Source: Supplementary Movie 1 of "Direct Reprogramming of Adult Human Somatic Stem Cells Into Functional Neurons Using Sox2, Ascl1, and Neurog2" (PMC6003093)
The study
The authors transfect mesenchymal stem cells from human umbilical cord with plasmids for the transcription factors Sox2, Ascl1 or Neurog2, alone or in pairs, and test whether the cells take on neuronal properties. The human cells are grown together with neonatal mouse hippocampal cells.

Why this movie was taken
It is part of the functional tests, about 3 weeks after transfection (23 days in the figures). The culture is loaded with the calcium dye Oregon Green 488 BAPTA-1 (grey; brighter when calcium rises) and filmed without stated stimulation. Single panel, one field; no labels tell human from mouse cells. The human cells received Sox2 plus either Neurog2 (more likely from file order) or Ascl1; the available legend, for Movie 2, names both pairs. That legend gives 1200 frames, 10 ms exposure, no interval; the paper gives 17 s of imaging. Many frames in this file are repeats, so exact timing is uncertain. No scale bar.

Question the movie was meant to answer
Does calcium signal change spontaneously in the cells of this field, and if so in which cells and with what timing relative to each other?

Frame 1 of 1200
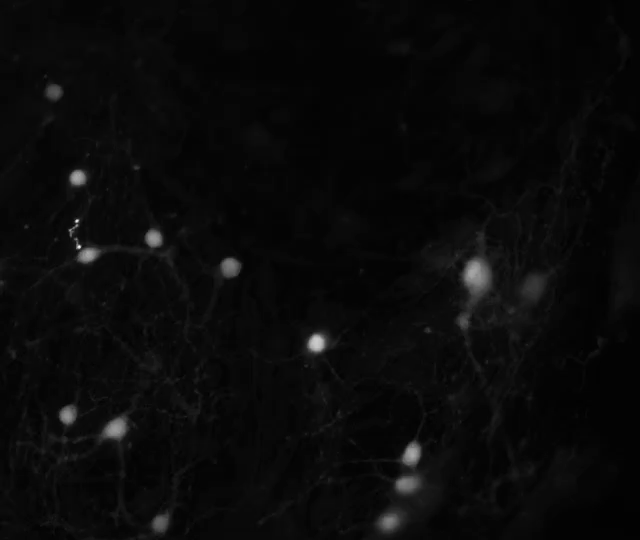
This is a mixed culture in which human cord mesenchymal stem cells, pushed toward a neuronal fate by Sox2 plus a proneural factor, share a dish with neonatal mouse hippocampal cells. In working neurons, action potentials open voltage-gated calcium channels. Calcium then enters the soma within milliseconds and is cleared over hundreds of milliseconds to seconds by pumps, exchangers and buffers, so Oregon Green BAPTA-1 reports firing as a fast rise and slower decay. If synapses link the cells, excitation can spread and many somata may rise together. Lone or slow rises would instead suggest intrinsic activity or release from internal stores, which glia and unconverted stem cells can also show.

At the start, about a dozen compact somata have taken up dye, and several have a neuron-like form: one in the lower left group sends out several processes, and a large soma tapers into a thick process with a swelling along it. Fine neurites mesh between the cells, so contact is plausible, but synapses cannot be seen. Because this dye already fluoresces at resting calcium, the brighter somata may simply hold more dye, be thicker or lie in better focus. One frame therefore gives no evidence of activity, and shape alone cannot tell human from mouse.

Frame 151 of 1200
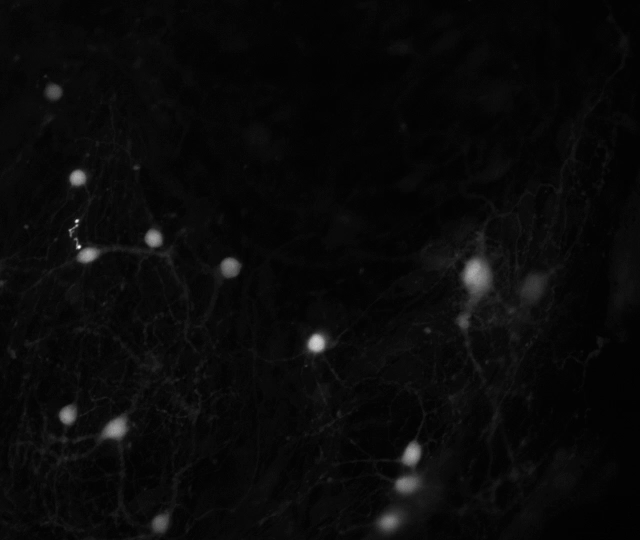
The loaded cells stay at a steady calcium level through this stretch, roughly 2 s if the 17 s recording spans all 1200 frames. No soma clearly rises or decays, neither the brightest central cell nor the large tapered one, and neighbours show no shared change. The neurites look crisper than at the start only because the first frame is more heavily compressed, so this is not calcium entering processes.

Steady fluorescence means calcium entry and removal are balanced, which also supports reading the brightness differences between somata as dye content, thickness or focus rather than ongoing transients. It does not show that the cells cannot fire. Hippocampal cultures elsewhere often sit quiet for seconds between bursts, and a single spike may raise this dye's signal too little to see by eye. A strong burst should have left a visible decaying tail, so the field is probably between bursts or inactive so far. This interval serves as a baseline for any later rise.

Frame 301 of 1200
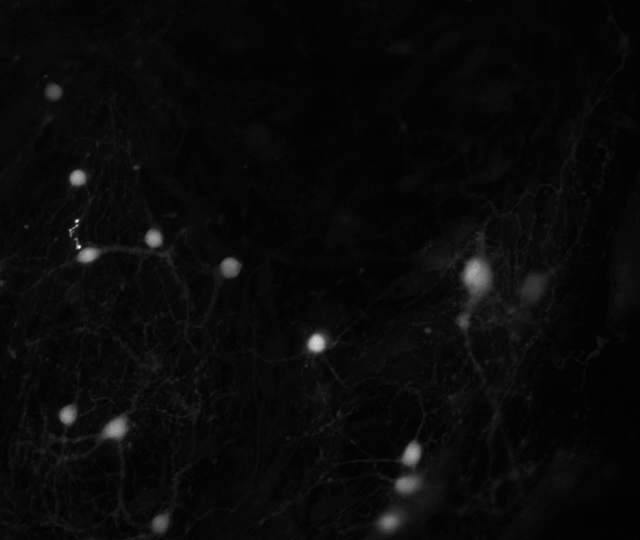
A few cells have just fired while the rest of the network stays silent. Near frame 207, about 2.9 s into the file if 17 s spans it, calcium steps up by about 3 to 4% in three separate somata: the central cell, the upper left cell with the arching process, and the small soma beside the multipolar cell at lower left. The neurites gain about 10% around the lower left and upper left cells and slightly less along the central cell's links, while the fibres around the large tapered soma and nearly all other somata do not change.

Each step is complete within about 60 ms and then fades over a second or more. Such a small, sharp rise with a slow tail probably reports one or very few action potentials opening voltage-gated calcium channels; in mouse hippocampal cultures, Oregon Green transients grow with the number of spikes (PMC9917029). Three distant cells stepping in the same few frames, without their neighbours, suggests a shared synaptic drive or one cell exciting the others, although coupling is not tested here. The volley failed to recruit the rest of the field.

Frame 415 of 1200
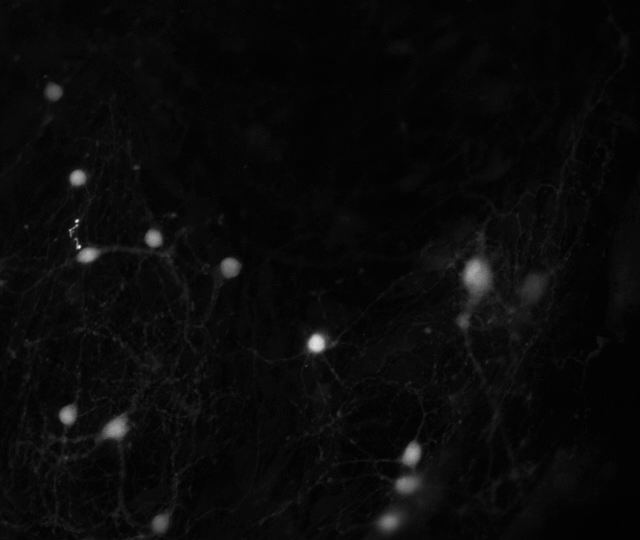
A small set of cells has begun firing in a stepwise sequence, and the rest of the network is not yet recruited. After a quiet stretch to about frame 383, calcium steps up by 3 to 4% in the central cell and the small lower left soma at frames 385 to 389, then in the upper left cell with the arching process at 389 to 391, as the neurites around the lower left cells gain about 15%. A second step follows near frames 399 to 403 in the central cell and the small lower left soma, now joined by the outermost upper left soma. At frame 415 the central cell and that outermost soma rise a third time.

The first three cells had all stepped together earlier, so they are probably the more excitable or better connected part of this network. Each step is the size expected of one or a few spikes, and calcium summates because it is cleared more slowly than the steps arrive, about 0.2 s apart. The large tapered soma, its dim neighbour and the central cell's lower neighbours still hold at rest. The mounting activity in a few cells could be early synaptic recruitment, or a shared input from outside the field.

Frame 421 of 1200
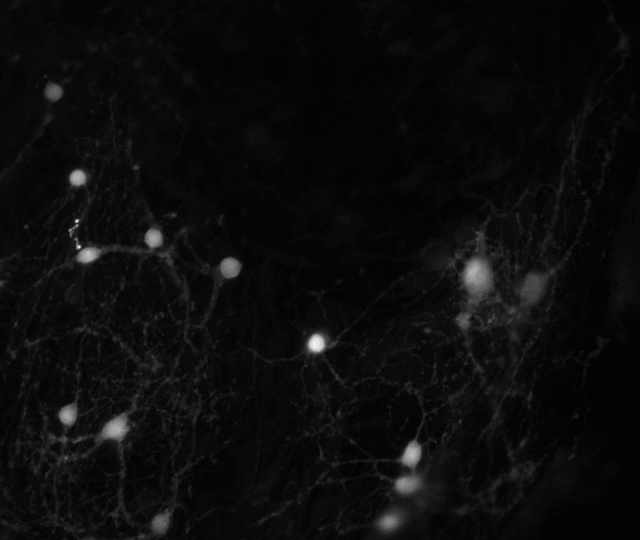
The whole network is now being recruited into a burst. Calcium starts up in the central cell, the multipolar cell and the outermost upper left soma by frame 417, and by frame 419 almost every soma and every neurite field is rising. At frame 421 the neurites average about 75% above their resting signal, and the dim soma beside the large tapered one is up about 40%. Most other somata have gained roughly 6 to 18%, the large tapered one least clearly among them, and all are still climbing.

Recruitment of separate arbours within about 60 ms, if 17 s spans the file, fits action potentials opening voltage-gated channels and recurrent synaptic excitation spreading them, and is far too fast for a glial calcium wave. The cells that stepped alone just before are among the first to climb, so the burst probably grew from them, although an input from outside the field could have driven all. Neurites gain proportionally more than somata because thin processes have much membrane for little volume. Human and mouse cells cannot be told apart.

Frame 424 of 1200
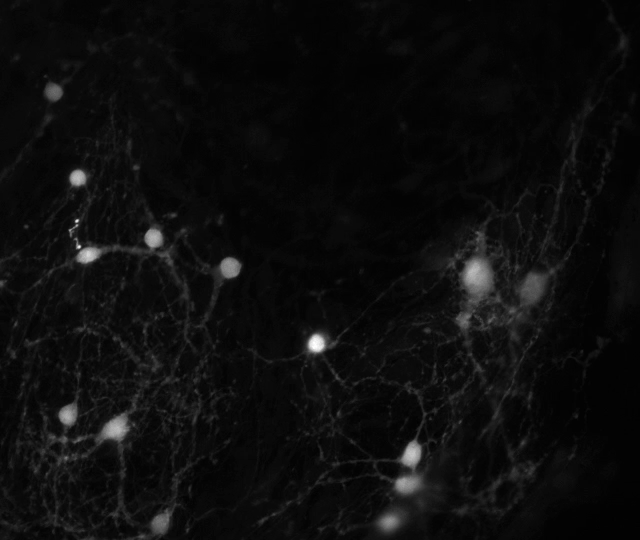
The burst is at its steepest, with calcium climbing in neurites and somata together. Over these three frames, about 40 ms if 17 s spans the file, the average neurite signal goes from about 75% to about 100% above rest, with similar gains in the lower left mesh, the links below the central cell and the fibres near the large tapered soma. The dim soma beside the large one climbs from about 40% to 60%, and the multipolar cell, the cells with upper left processes and the central cell's lower neighbours each gain several per cent more.

A continuing steep climb after the first recruitment means that calcium entry still far exceeds removal. The cells are probably firing repeated spikes, each adding calcium before the previous load has cleared, as in the small steps that came before but now summed across the network. A single synchronous spike would have produced most of its rise by now. The dye follows calcium with its own delay, so spikes cannot be counted from this climb.

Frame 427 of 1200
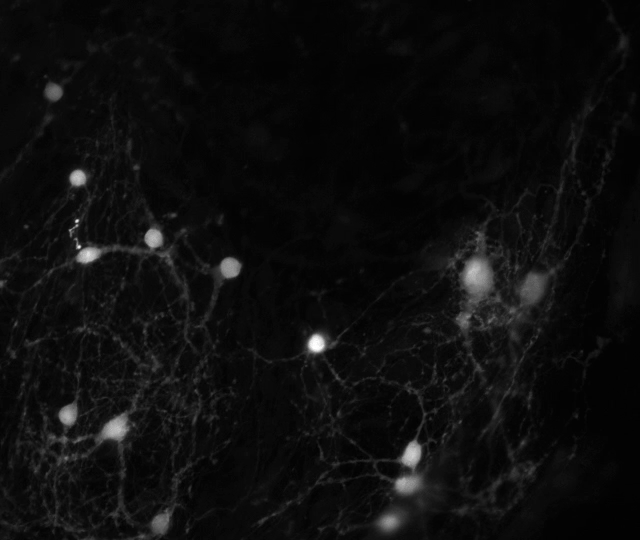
The network is still in the rising phase of its burst, and calcium entry continues to outpace removal. In three frames, about 40 ms if 17 s spans the file, the neurites climb from roughly 100% to nearly 130% above rest across the lower left mesh, the central cell's links and the fibres near the large tapered soma. The somata follow: the dim one reaches about 80%, the lower of the central cell's close neighbours about 40%, the multipolar cell and the cell with the arching process about 30%, and the large tapered soma only about 16%.

The differences between cells are informative. The dim soma gains most relative to its low resting signal, while the large tapered one lags, as expected if its volume or its thick, out-of-focus body dilutes calcium entering at the surface. Differences in spike number could do the same, and dye content and resting calcium also affect the percentages, so these values do not rank how hard each cell fired. Firing appears to be sustained rather than a single volley.

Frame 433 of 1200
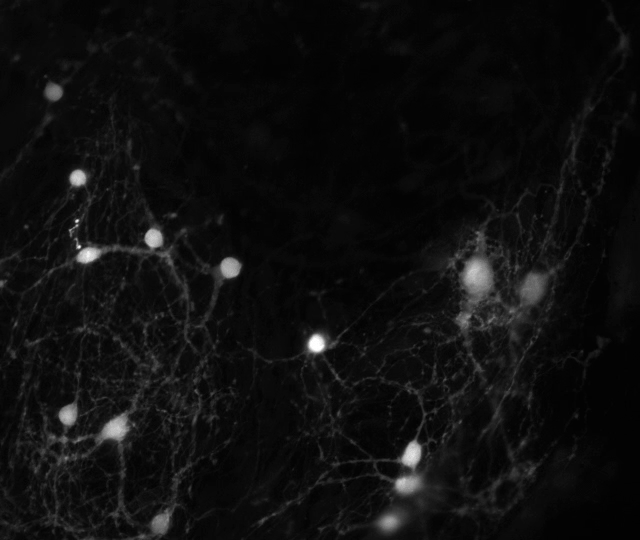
The burst keeps loading the cells with calcium, although the neurite climb is beginning to slow. Over about 85 ms, if 17 s spans the file, the neurites rise from nearly 130% to about 160% above rest, at roughly half their earlier rate. The somata are catching up: the lower of the central cell's close neighbours goes from about 42% to 61%, the cell with the arching process from 32% to 46%, and the dim soma passes 100%. The large tapered soma still trails at about 21%.

In several upper left and lower left cells, the edge of the soma brightens earlier and more steeply than its middle. Calcium entering through surface channels has to diffuse inward to the cell centre, where the nucleus lies, and neurites crossing the edge may add to the difference. Work in hippocampal neurons finds that the nuclear envelope itself adds no measurable delay (PMC1950097). The slowing in neurites means that removal is gaining on entry, through falling spike rate, stronger extrusion or a dye approaching saturation.

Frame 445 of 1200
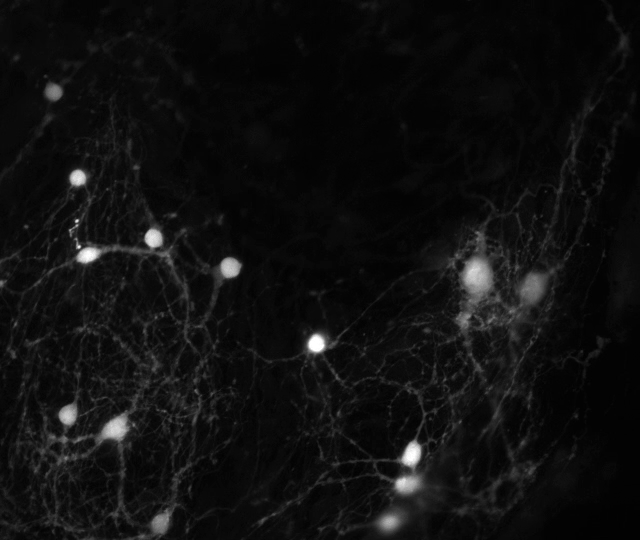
The burst is reaching its peak in the neurites while the somata continue to fill. Over about 0.17 s, if 17 s spans the file, the neurites gain only a little more, from about 160% to 180% above rest, so entry and removal are nearly balanced there. The somata still climb clearly: the large tapered soma from about 21% to 31%, the lower of the central cell's close neighbours from 61% to 83%, its oval neighbour from 43% to 66%, and the dim soma to about 134%. The central cell has reached the top of the recorded range, so its true peak is hidden.

Thin processes have more pump-bearing membrane for their volume, so they approach balance first; somata lag because calcium must spread inward from the surface. Calcium has now risen for about 0.4 s, which points to repeated spiking through much of that time rather than one spike, although the tightly binding dye stretches the signal. Every soma in the field takes part in the event to some degree, even those that were silent during the earlier small steps.

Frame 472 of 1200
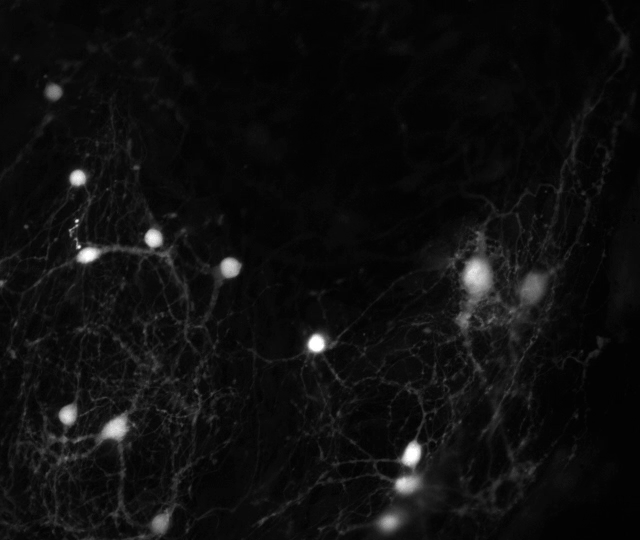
The burst has ended in the neurites, which peak near frame 449 and now clear calcium, while several somata are still filling. The neurites fall from about 180% to 150% above rest over about 0.4 s, if 17 s spans the file, in the lower left mesh, the links below the central cell and the fibres near the large tapered soma alike. The dim soma peaks near frame 455 and starts down. The large tapered soma goes on rising, from about 31% to 42%, and the small soma beside the multipolar cell from about 45% to 56%. The central cell and its oval neighbour are at the top of the recorded range.

A fall in processes beside a late gain in somata fits the end of strong firing: extrusion wins first where membrane is plentiful, while calcium already inside large somata spreads toward the centre. The dye's slow unbinding delays both. The shared rise of about 0.45 s, with neurites and somata both taking part, is best explained by a synchronized train of spikes.

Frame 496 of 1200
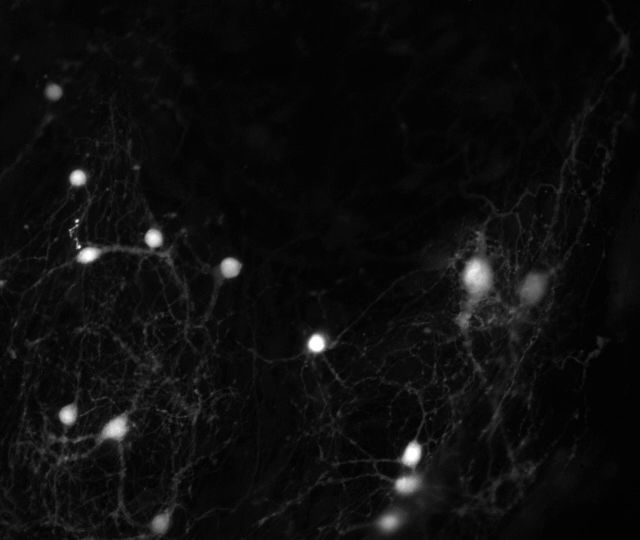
The neurites keep clearing calcium after the burst, and the somata are passing their peaks one by one. Over these 24 frames, about 0.34 s if 17 s spans the file, the average neurite signal falls from about 150% to 120% above rest. The dim soma drops from about 124% to 110%, the lower of the central cell's close neighbours from 85% to 78%, and the cell with the arching process from 67% to 63%. The multipolar cell is flat, and the large tapered soma still creeps up to about 45%.

This order fits surface-to-volume ratio. Pumps and exchangers, probably including sodium-calcium exchange, empty thin processes quickly, while a big cell body redistributes its load before losing it. No fresh step appears in any cell that can be read, so the strong firing has stopped; the central cell and its oval neighbour remain at the top of the recorded range and could hide small ones. The thick arching process and the thin fibres around it fade together, so no difference in clearance between dendrites and axons is evident.

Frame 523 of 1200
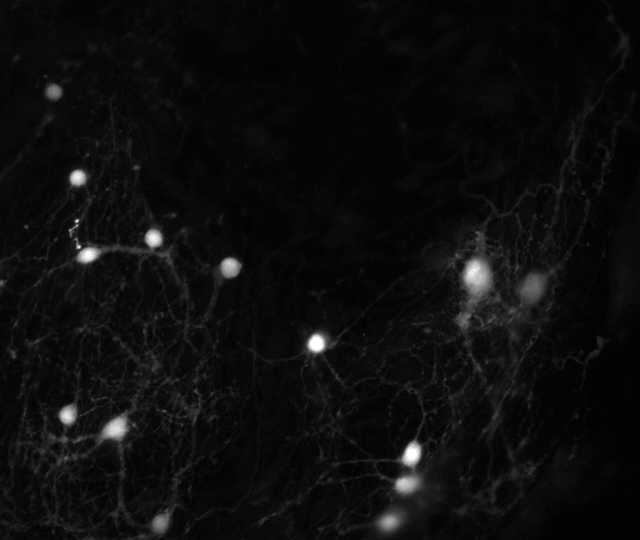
The network is recovering from its burst, with calcium falling clearly in the neurites and beginning to fall in most somata. Over about 0.4 s, if 17 s spans the file, the neurites drop from about 120% to 97% above rest, the dim soma from about 110% to 99%, and most upper and lower left somata by a few per cent. The large tapered soma sits on its peak near 45%. No readable cell shows a new step.

The neurites have lost nearly half their peak rise within about a second, a normal pace for pumps and exchangers working against a heavy load. Oregon Green BAPTA-1 slows what is seen: its dissociation constant of about 0.17 µM means it gives calcium up slowly (PMC4285738), and in a strongly loaded cell it may be close to saturation. Mitochondria that took up calcium may also return it. The silence after the burst could reflect potassium currents or depleted transmitter vesicles, but this is a guess, and the event gives no rhythm.

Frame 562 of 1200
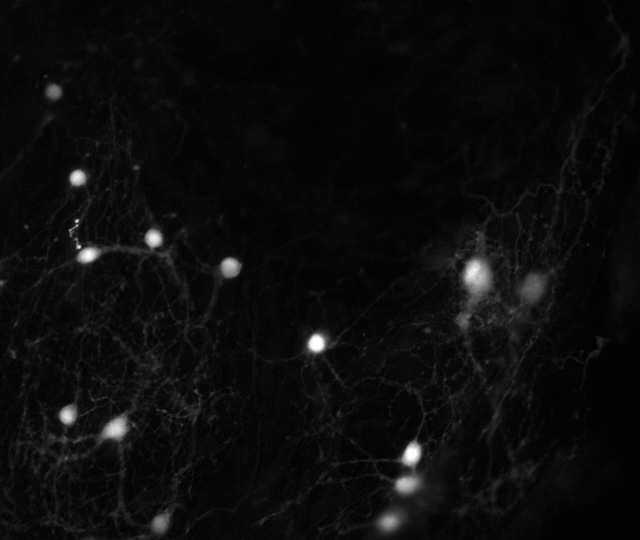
The neurites pass the halfway point of their recovery, and no readable cell fires again. Over about 0.55 s, if 17 s spans the file, their signal falls from about 97% to 73% above rest; half of the peak rise is gone by about frame 535, some 1.2 s after the peak. The dim soma drops from about 99% to 84%, and most other somata lose 3 to 9% of their resting signal. The large tapered soma is still near its peak, and the central cell and its oval neighbour remain at the top of the recorded range.

The cells are therefore far from rest, and the somata hold their load longer than the processes, as their smaller surface for each volume predicts. Bleaching cannot explain this pattern: resting signal in most somata drifted by only a few per cent before the burst, and it would not spare the large soma while dimming nearby fibres. Continued extrusion, slowed by buffering and the dye, remains the simplest account.

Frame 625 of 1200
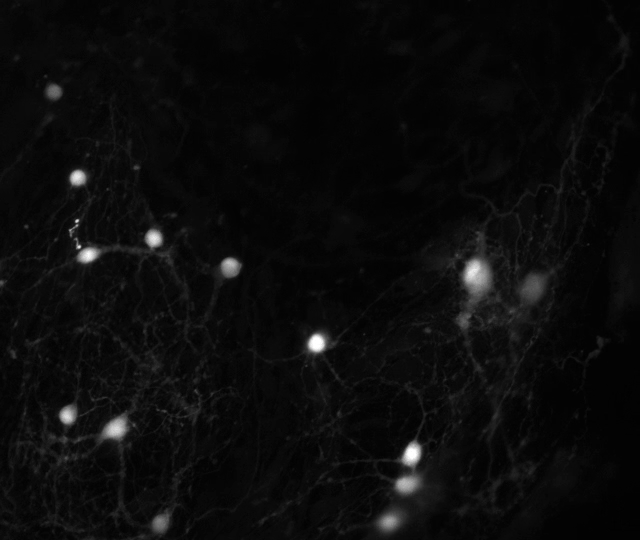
The cells continue to clear the burst's calcium and are still well above rest. Over about 0.9 s, if 17 s spans the file, the neurites fall from about 73% to 52% above their resting signal, in the lower left group and near the large tapered soma alike. The dim soma drops from about 84% to 66%, the large tapered soma has at last turned down, from 45% to 41%, and the remaining somata stand roughly 25 to 70% above rest. No process or soma shows a fresh step.

Nearly 3 s after the burst began, the somata keep more of their peak than the processes do. The slowing of the neurite decline is expected as calcium falls, since pumps and exchangers work more slowly near rest, and the dye keeps releasing what it bound. The three cells that fired early and alone are quiet too. With calcium still raised, calcium-activated potassium channels could be holding excitability down, but the movie does not report membrane potential.

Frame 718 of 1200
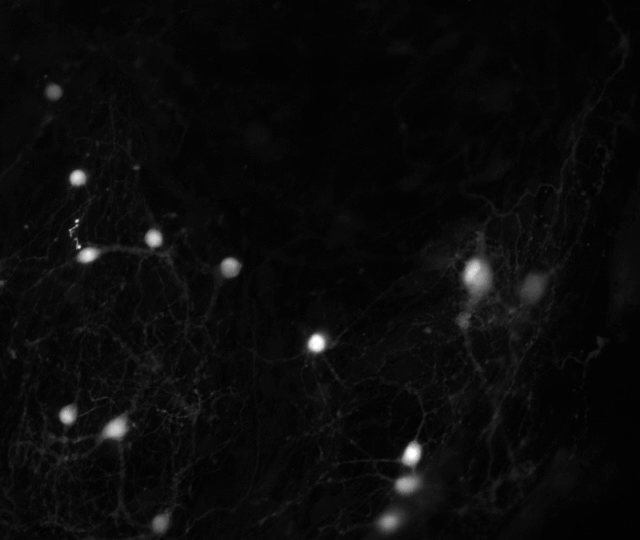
The network stays silent while its cells go on unloading calcium. Over about 1.3 s, if 17 s spans the file, the neurites decline from about 52% to 33% above rest, the dim soma from about 66% to 45%, and the large tapered soma from 41% to 32%. The other somata remain some 18 to 65% above rest, with the oval neighbour of the central cell the highest. No soma or neurite shows a new step.

More than 4 s after the burst began, recovery is still incomplete, longest in the somata. A large load, slow extrusion near rest, return of calcium from mitochondria and the tightly binding dye could each contribute; low-rate firing too weak to see as steps might also slow the fall. Bleaching is a minor part, because the same somata dimmed by only a few per cent during the 5 s before the burst. The pause outlasts the brief loss of excitability after a single spike, but quiet seconds between bursts are common in other hippocampal cultures.

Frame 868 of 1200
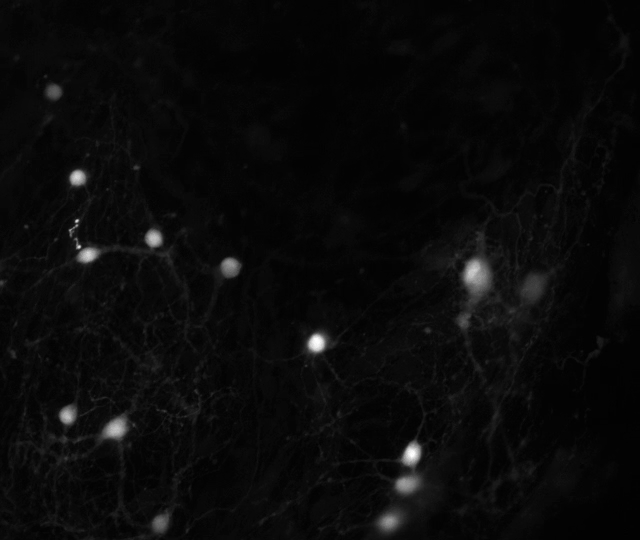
The network remains silent, and calcium keeps sliding toward rest. Over about 2.1 s, if 17 s spans the file, the neurites fall from about 33% to 17% above their resting level, and the dim soma from about 45% to 20%. Most other somata drop by roughly 5 to 16% of their resting signal and end about 10 to 27% above rest; the oval neighbour of the central cell is still about 55% above it.

No cell shows a sharp step, even one as small as those seen in a few cells before the burst, so spiking that loads visible calcium is absent or very weak. Recovery differs between cells: the processes are nearly back, the dim soma unloads quickly, and the oval cell slowly. Its peak was cut off at the top of the recorded range, so a larger load is a likely reason, though weaker extrusion would look the same. Vesicle refilling and slow potassium currents recover over seconds in other hippocampal neurons; whether they set this pause is a guess.

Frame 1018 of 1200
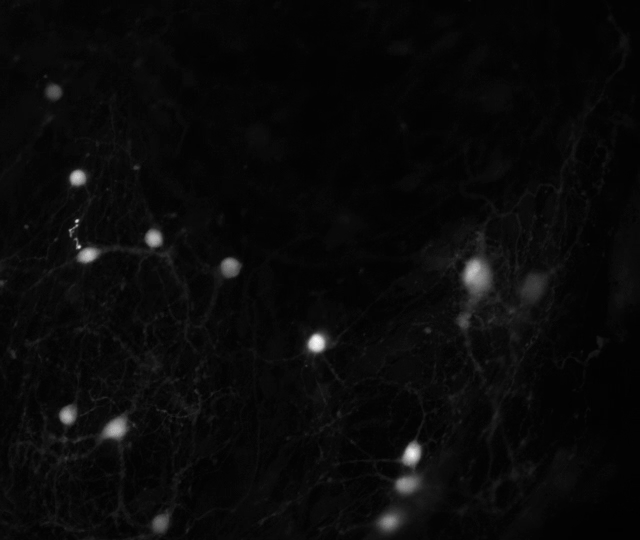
The network stays silent for another 2.1 s or so, if 17 s spans the file, and its processes approach resting calcium. The neurites decline from about 17% to 10% above rest, and the dim soma from about 20% to 9%. The other somata also keep falling and end about 5 to 21% above rest, apart from the oval neighbour of the central cell, which drops from about 55% to 43%. No soma or neurite shows a fast rise.

The cells have now been without a visible step for about 8 s since the burst peaked. The declining somatic signals are the burst's long tail rather than new activity, because they fall smoothly in every cell. Near rest, bleaching of a few per cent becomes a real share of what is lost in the neurites, but not in the oval cell, whose fall is too large. Network bursts here are therefore spaced by many seconds, and any regular rhythm would have to be slower than about one per 8 s.

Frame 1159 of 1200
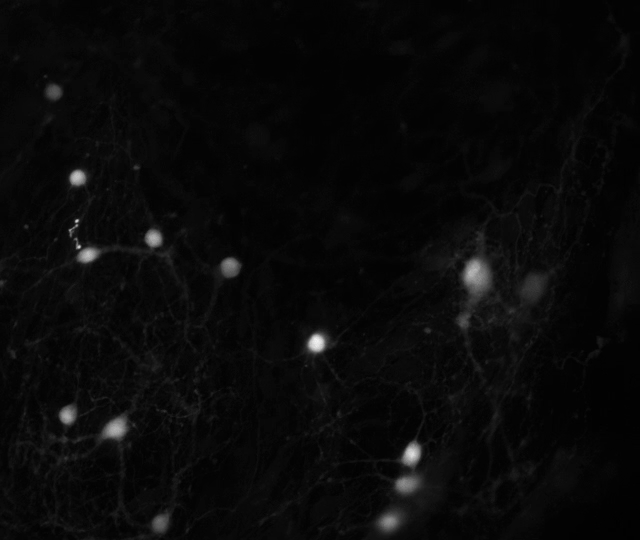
The neurites settle close to resting calcium, while some somata are still finishing their recovery from the burst. Over about 2.0 s, if 17 s spans the file, the neurites go from about 10% to 7% above rest. The large tapered soma and the central cell's lower neighbours each lose several per cent of their resting signal, and the oval one is still about 30% above rest. The dim soma and the outermost upper left soma are within a few per cent of it. No cell shows a step.

The record so far holds two small events limited to a few cells, a staircase in those cells leading into one network-wide burst, and about 10 s of silence. The fast, shared rise and long decay in both neurites and somata fit neuronal spiking, not a glial wave. Other hippocampal cultures alternate bursts with quiet periods (PMC1857824). One network burst says nothing about rhythm, and neither the species of the firing cells nor their synapses can be read. Mouse neurons alone could have produced it.

